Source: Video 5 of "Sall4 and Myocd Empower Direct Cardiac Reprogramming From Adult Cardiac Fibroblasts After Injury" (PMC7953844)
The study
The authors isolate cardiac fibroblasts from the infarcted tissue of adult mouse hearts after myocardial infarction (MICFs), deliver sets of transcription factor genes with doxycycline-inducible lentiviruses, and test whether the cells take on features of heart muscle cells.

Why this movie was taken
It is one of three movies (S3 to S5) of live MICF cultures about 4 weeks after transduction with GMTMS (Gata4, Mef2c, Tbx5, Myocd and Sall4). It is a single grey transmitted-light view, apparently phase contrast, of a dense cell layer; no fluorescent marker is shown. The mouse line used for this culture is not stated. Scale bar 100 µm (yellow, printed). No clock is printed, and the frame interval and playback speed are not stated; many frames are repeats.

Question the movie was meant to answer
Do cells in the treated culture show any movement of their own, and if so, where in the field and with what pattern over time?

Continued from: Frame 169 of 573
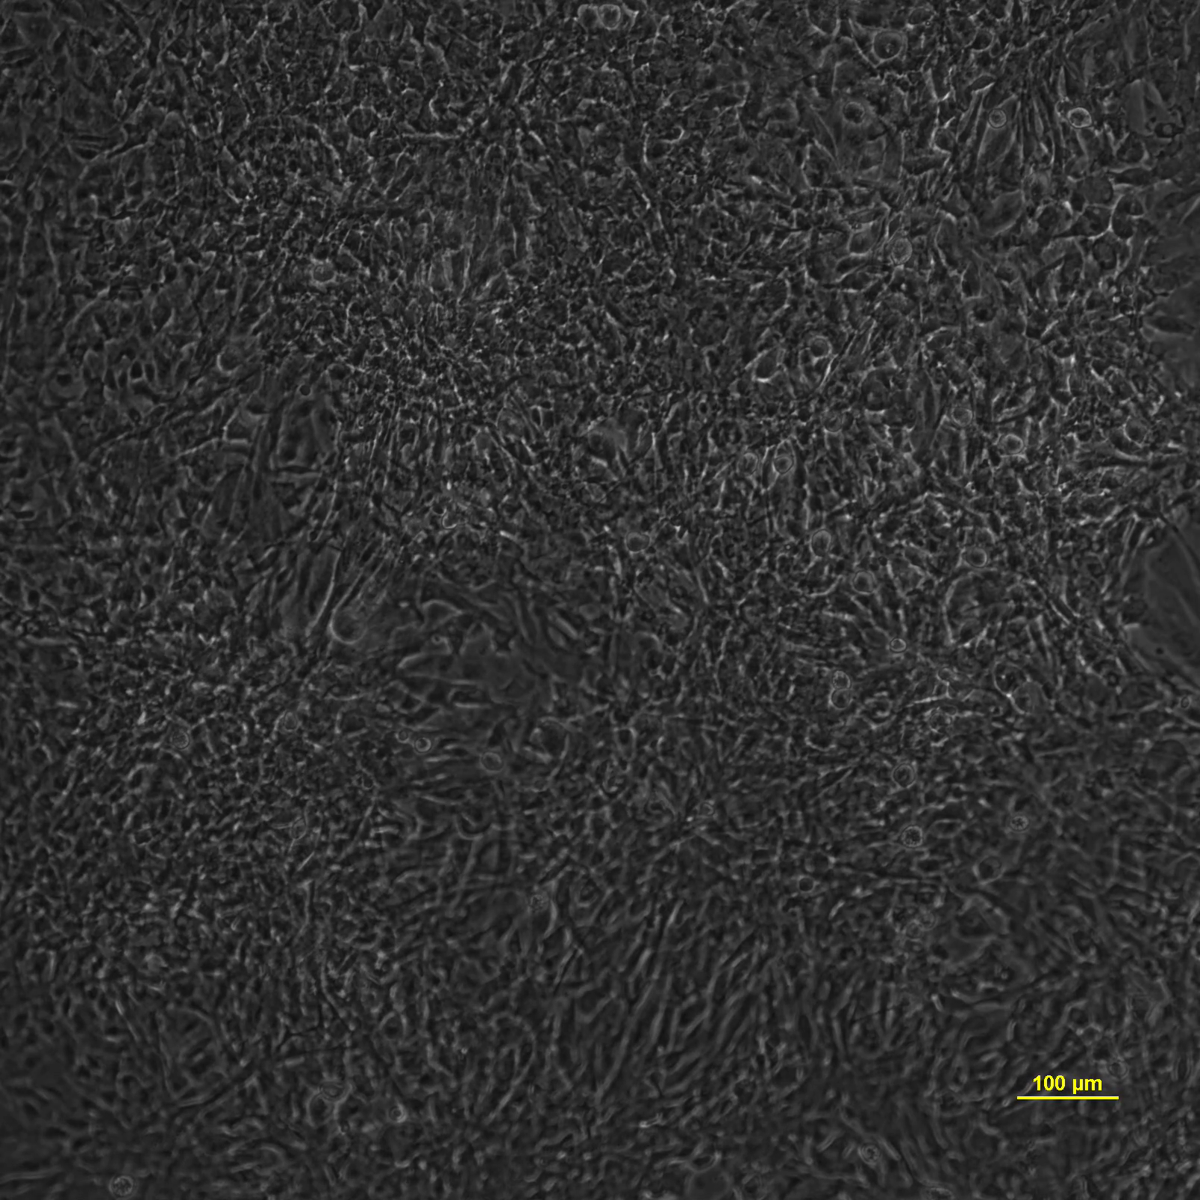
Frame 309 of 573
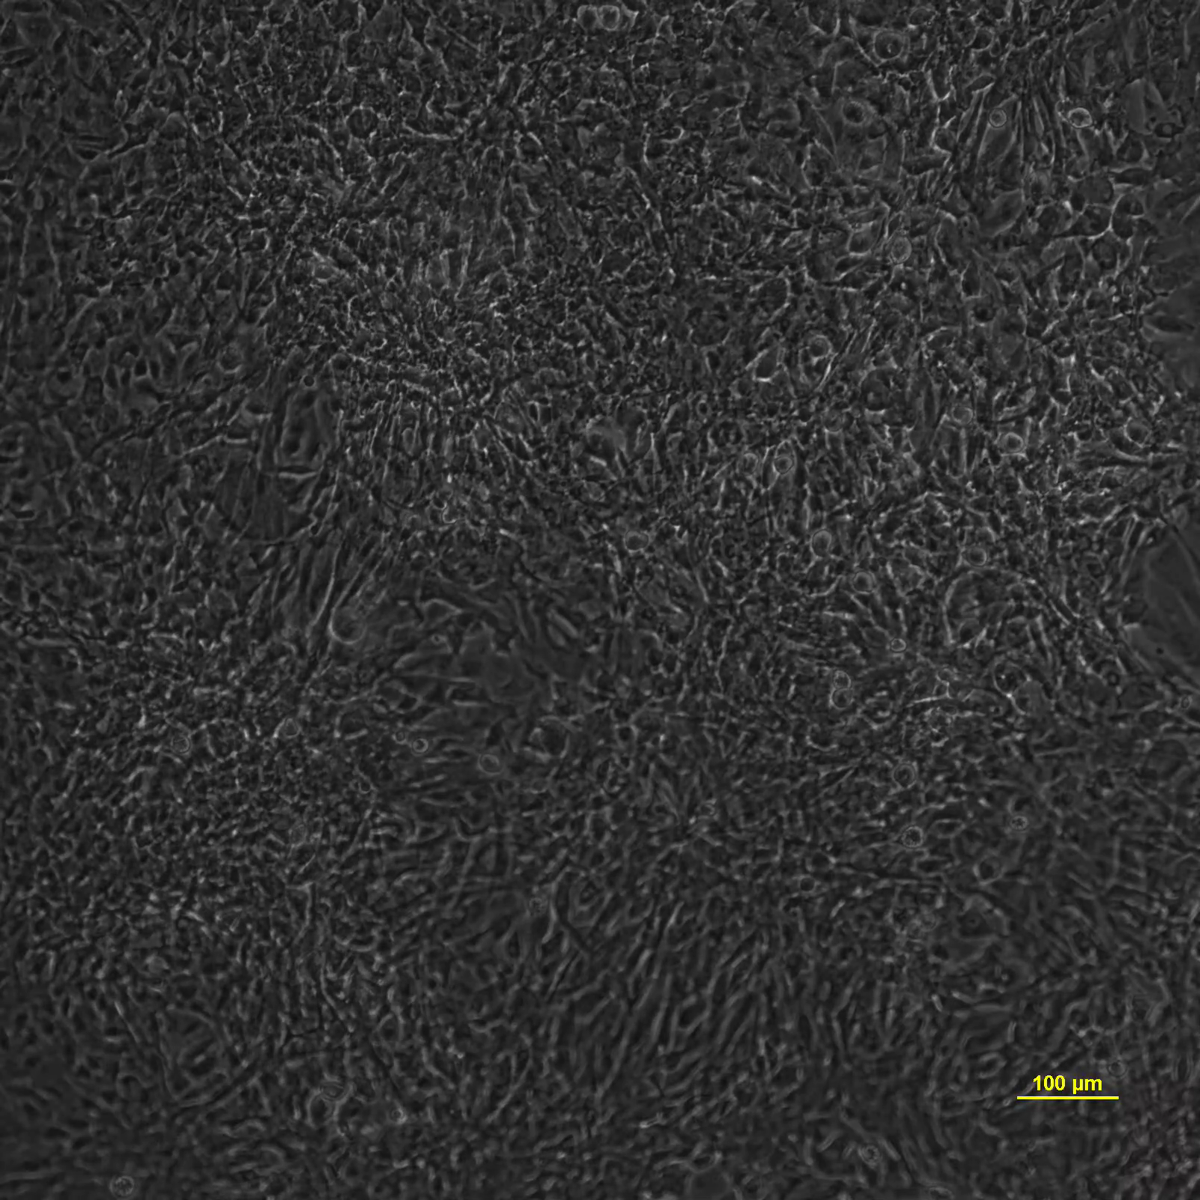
Contraction waves keep crossing the sheet in the same direction. One reaches the broad polygonal cells near frame 184 and another near frame 257, each moving rounded cells there by roughly 7 to 13 µm before they return. Between these, the outer margin of the dense-patch half contracts again near frame 212, well before the broad cells respond. A further wave is under way at the end: cells on the flank of the dense patch are pulled about 6 µm toward it, so small cells form converging streaks, while the broad-cell half is slack.

The dense patch is therefore a generator, but one of several that shorten in turn, and the broad cells are another. Myofibroblasts in culture also contract periodically with calcium, but individual contractions there are about 0.4 µm (PMC3653915), far smaller than this tissue movement, although many cells together could add up. Repeated, ordered and reversible shortening over most of the field fits electrically coupled, cardiomyocyte-like cells better. Neither sarcomeres nor calcium can be seen.

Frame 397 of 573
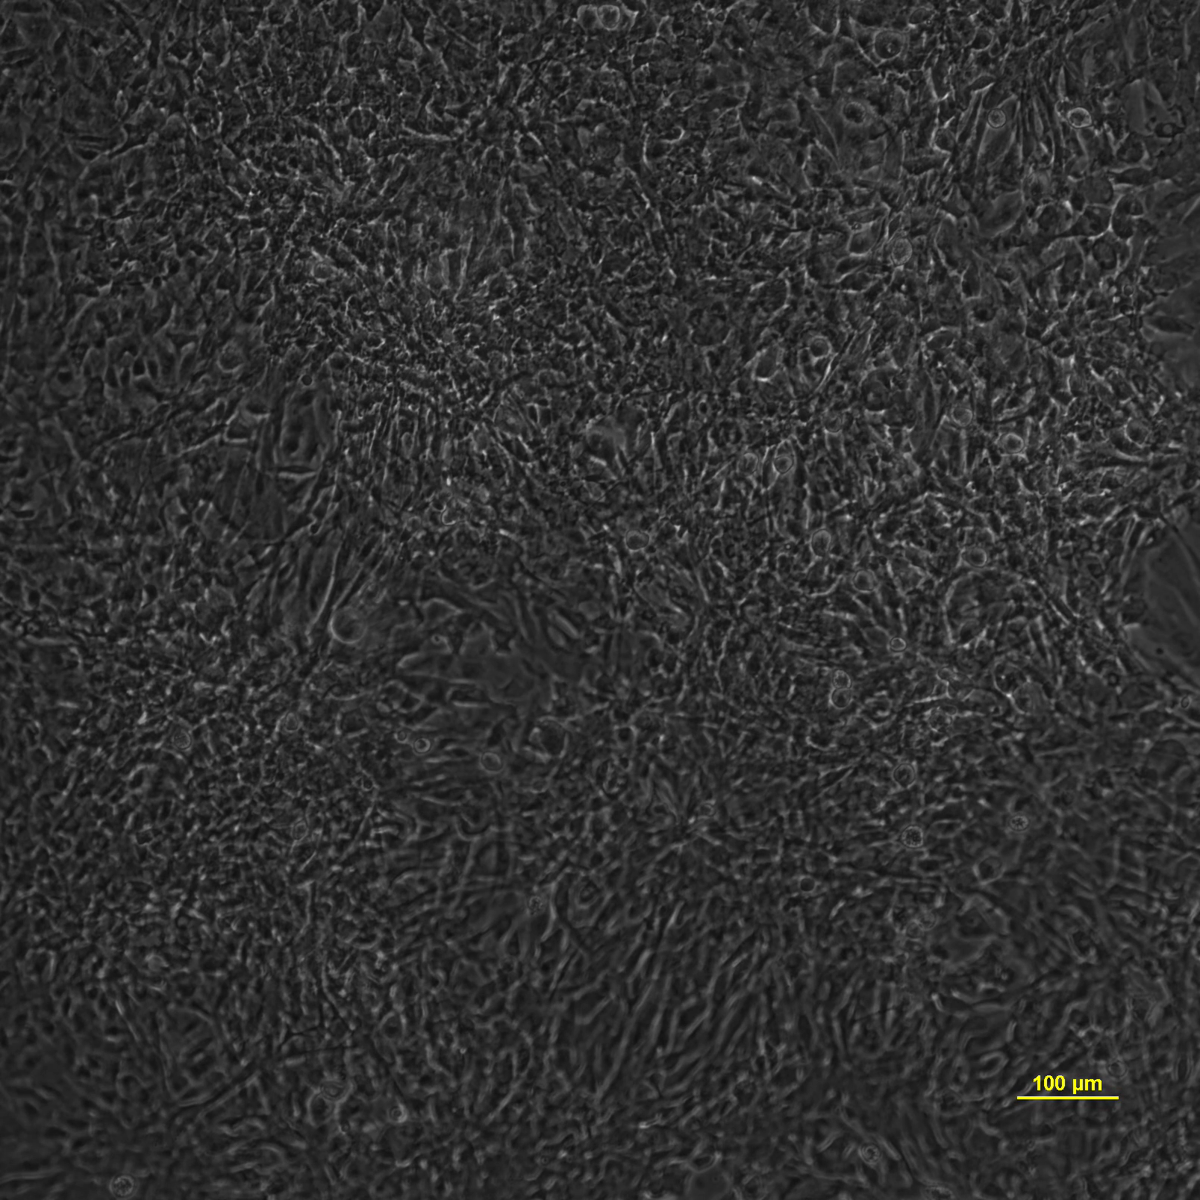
The sheet completes another wave and begins the next. After the dense patch shortens, the broad polygonal cells and their neighbours are pulled near frame 328, rounded cells there move about 4 to 10 µm, and the far edge follows. They have returned by about frame 364, when the dense-patch half is also slack. Near frame 377 the outer margin of that half contracts again. By the end the dense patch and its flank are displaced about 4 to 5 µm, while the broad-cell half has not yet responded.

The small net change between the first and last frames thus comes from catching similar phases of the cycle, not from a steady mechanical state. Elongated cells beside the ring-shaped cell move with their half during its contraction, so their changes are at least partly real and not only focus. Each region is quiet for part of every cycle, then shortens in its turn, which fits excitable tissue driven from one side. Images refresh less often in this stretch, so the exact duration of each pull is uncertain.

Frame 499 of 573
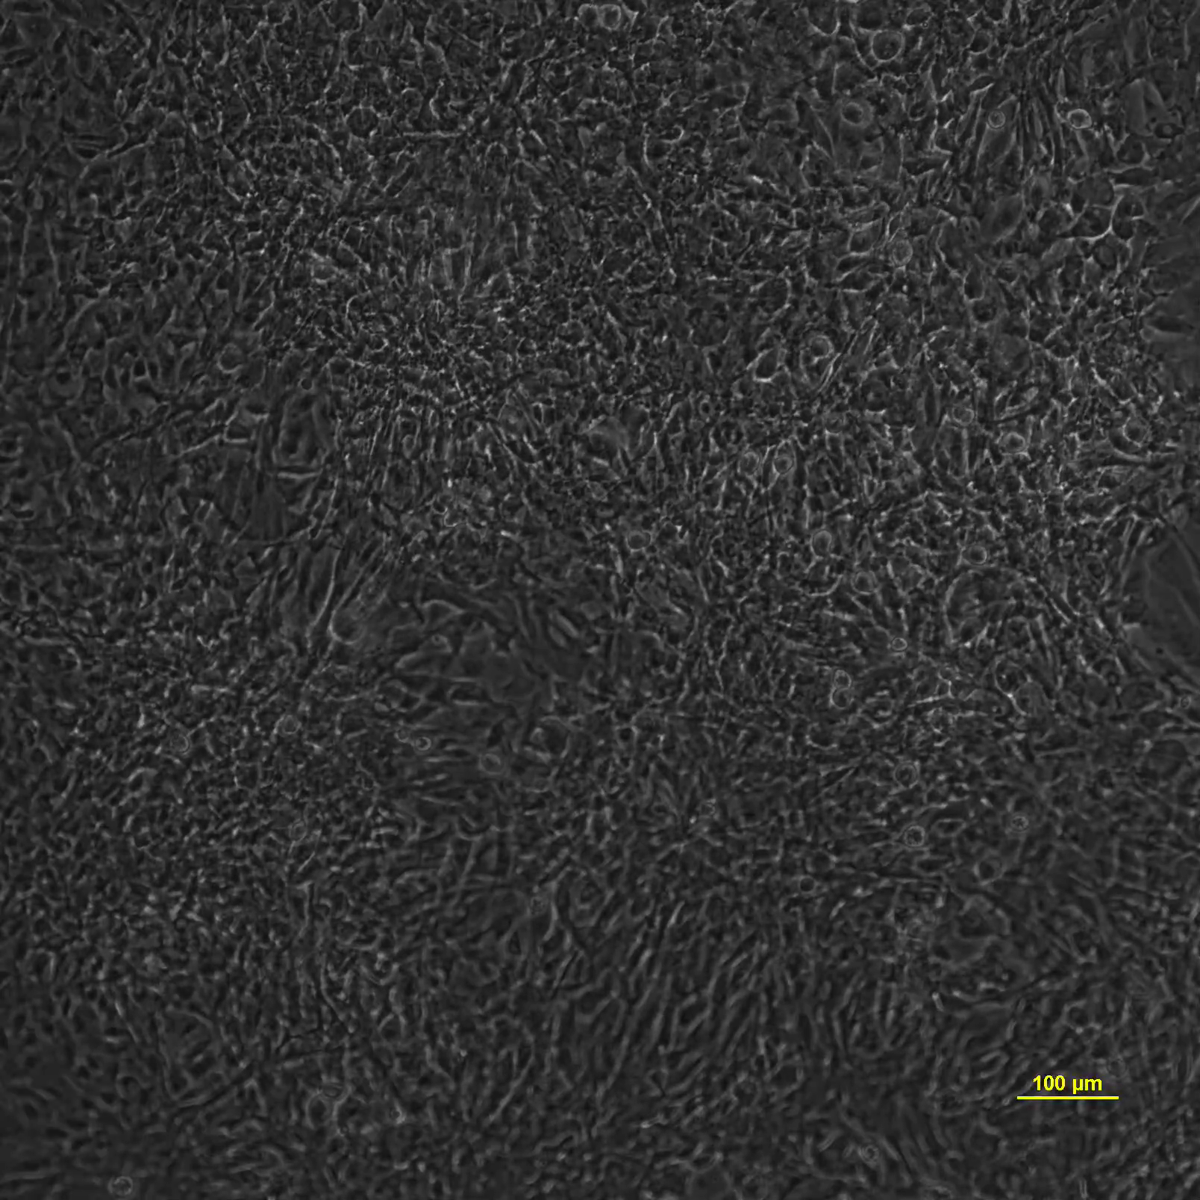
Two contractions reach the broad polygonal cells in this interval, and each is preceded by contraction in the opposite half. The wave already in the dense patch arrives near frame 412, and the next arrives near frame 484, about 72 frames later. Rounded cells move roughly 5 to 13 µm toward the densely packed cells, and the round-outlined cell beside them narrows to a crescent and then refills. Between the two, the broad-cell half is nearly still but the sheet as a whole is not. The outer margin of the dense-patch half shortens near frame 449 and the dense patch follows by frame 473. At the end most cells are within about 4 µm of rest.

Brief shortening followed by longer rest in each region, with a fixed order between regions, is what a calcium transient triggered by spreading excitation would produce. This strengthens the case for coupled cardiomyocyte-like cells, with fibroblast-like neighbours carried passively. Sarcomeres, calcium and voltage remain unseen, and frame counts alone give no rate.

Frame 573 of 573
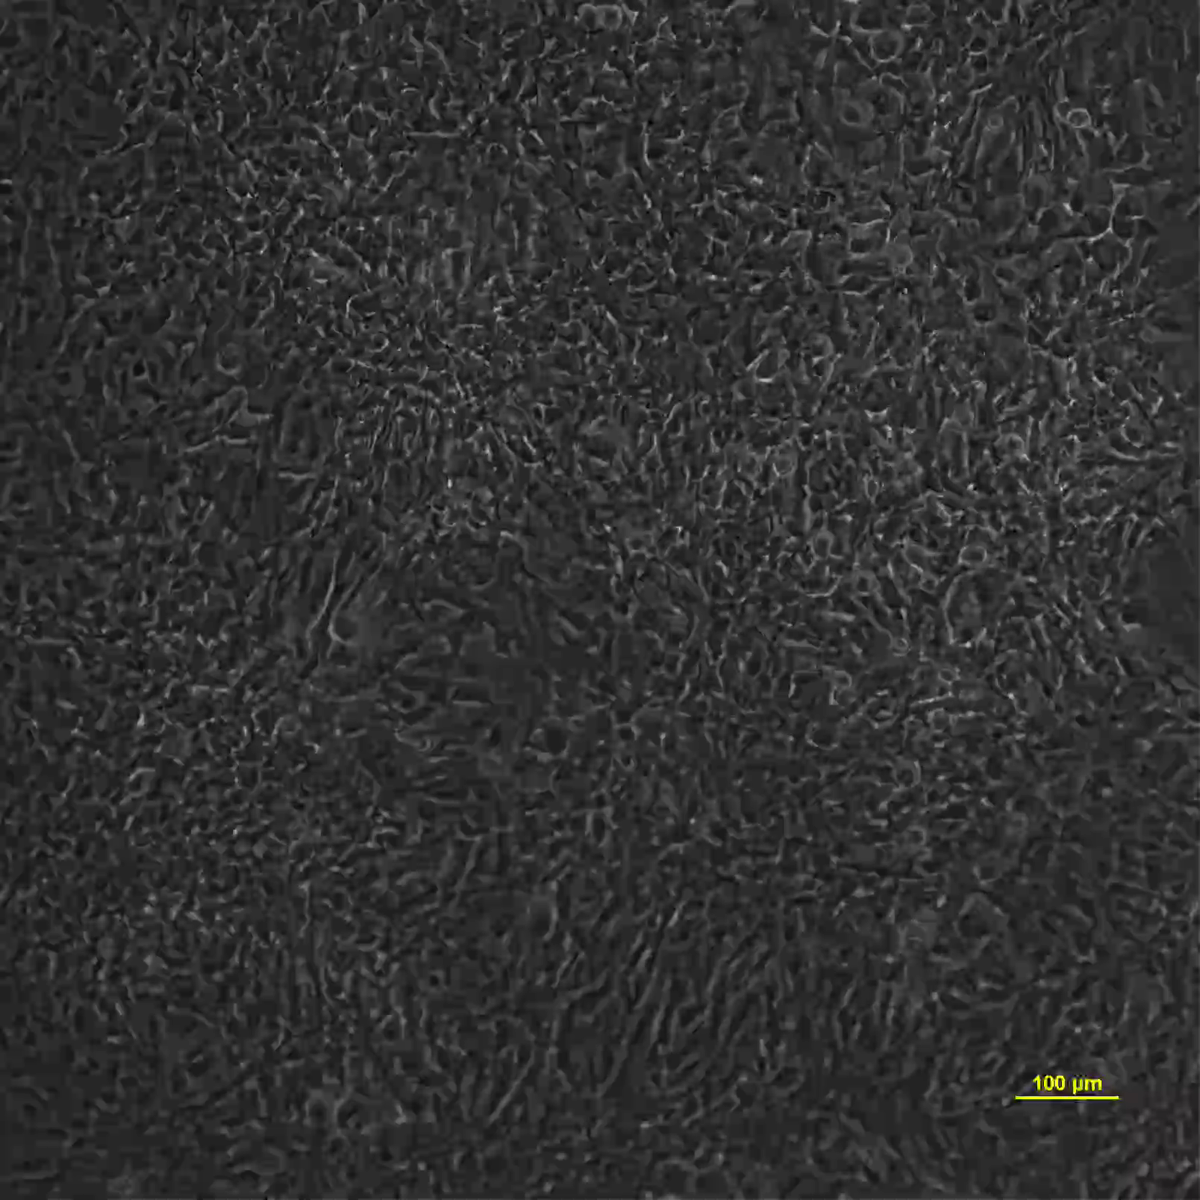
One more contraction wave crosses the sheet before the recording ends. After a quiet spell early in the interval, cells near the outer margin of the dense-patch half shorten near frame 518. The dense patch and its surroundings follow by about frame 545, and the broad polygonal cells are pulled near frame 561, with rounded cells there displaced about 6 to 12 µm and the round-outlined cell narrowed. The last image shows the release beginning: the dense-patch half is at rest and some cells near the broad cells are nearly home, but others remain 4 to 8 µm away. Compression blurs cell shape at this point.

The broad cells respond at intervals of about 72 to 84 frames through the movie, so the spacing is close to regular. Repeated brief shortening in a fixed order best fits excitable, coupled cells in which calcium drives actomyosin, perhaps with some sarcomeres, and fibroblast-like neighbours are partly pulled along. Activity is therefore widespread and not confined to one patch. Without a clock, a calcium signal or an untreated culture, the movie does not prove cardiomyocyte identity or give a beating rate.

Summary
This connected sheet of GMTMS-treated scar fibroblasts carries repeated waves of contraction. Each wave appears near the outer margin of the half that holds the dense patch, passes the fan and the dense patch, and then reaches the broad polygonal cells and the far edge. The movie opens with one wave already in the dense patch. Later waves start at the margin near frames 61, 140, 212, 295–302, 377, 449 and 518. The broad cells are pulled near frames 21, 99, 184, 257, 328, 412, 484 and 561, at intervals of about 72–84 frames (mean 77). The delay from margin to broad cells, about 0.8 mm, is 36–45 frames in the six clearest waves. The compacted zone itself moves, so many groups of cells probably shorten in turn, while rounded cells and some neighbours ride passively. Calcium-triggered actomyosin, perhaps with some sarcomeres, probably makes the force, and junctions and matrix restore the layer.

Frames 1, 169 and 397 nearly match around the broad cells because each falls before the wave arrives there; the dense-patch half is contracting in all three. Little strain accumulates. The last wave has only begun to release in the final image.

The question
The movie answers this well for movement and pattern. Cells across most of the field move, with tissue shifts of about 3–7 µm and rounded cells near the broad cells shifting about 5–13 µm. The motion is brief, reversible, nearly regular in frame number, and ordered in space. Beats per minute and wave speed cannot be given without a frame interval, and held images (about 6–12 frames each) limit the timing. Sarcomeres, calcium and voltage are not seen. With no untreated culture, the movie does not by itself show that GMTMS caused the movement. A review of GMTMS work reports abundant beating cells by day 28 and links Sall4 to contractility (PMC11817359).

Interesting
1. The wave is slow for heart tissue. It would cover only about 1.5 mm in one cycle, so at one beat per second it would travel about 1.5 mm/s, against roughly 34 cm/s in primary myocytes and 41 mm/s in the slow HL1-6 line (PMC6004038). Weak coupling through fibroblast-like cells is likely, since adding fibroblasts between cardiomyocytes slows propagation (PMC3123623). I am confident of the order, less of the cause. Voltage or calcium mapping with a gap-junction blocker would test it.

2. A mechanical relay is an alternative. Stretch at adherens junctions lets calcium into myofibroblasts and coordinates touching cells, but their individual contractions are about 0.4 µm (PMC3653915), much smaller than here. Confidence in this route is low. Blebbistatin during calcium imaging would separate the two, because an electrical wave should persist without force.

3. The source probably lies at or beyond the margin where waves appear. A pacemaker-like group or a wave circling outside the view could both give near-regular spacing. A wider field would tell them apart. Rounded cells near the broad cells also drift 1–3 µm before each wave arrives, which may be pre-stretch by contracting tissue upstream or slow settling of matrix; traction microscopy would distinguish these.

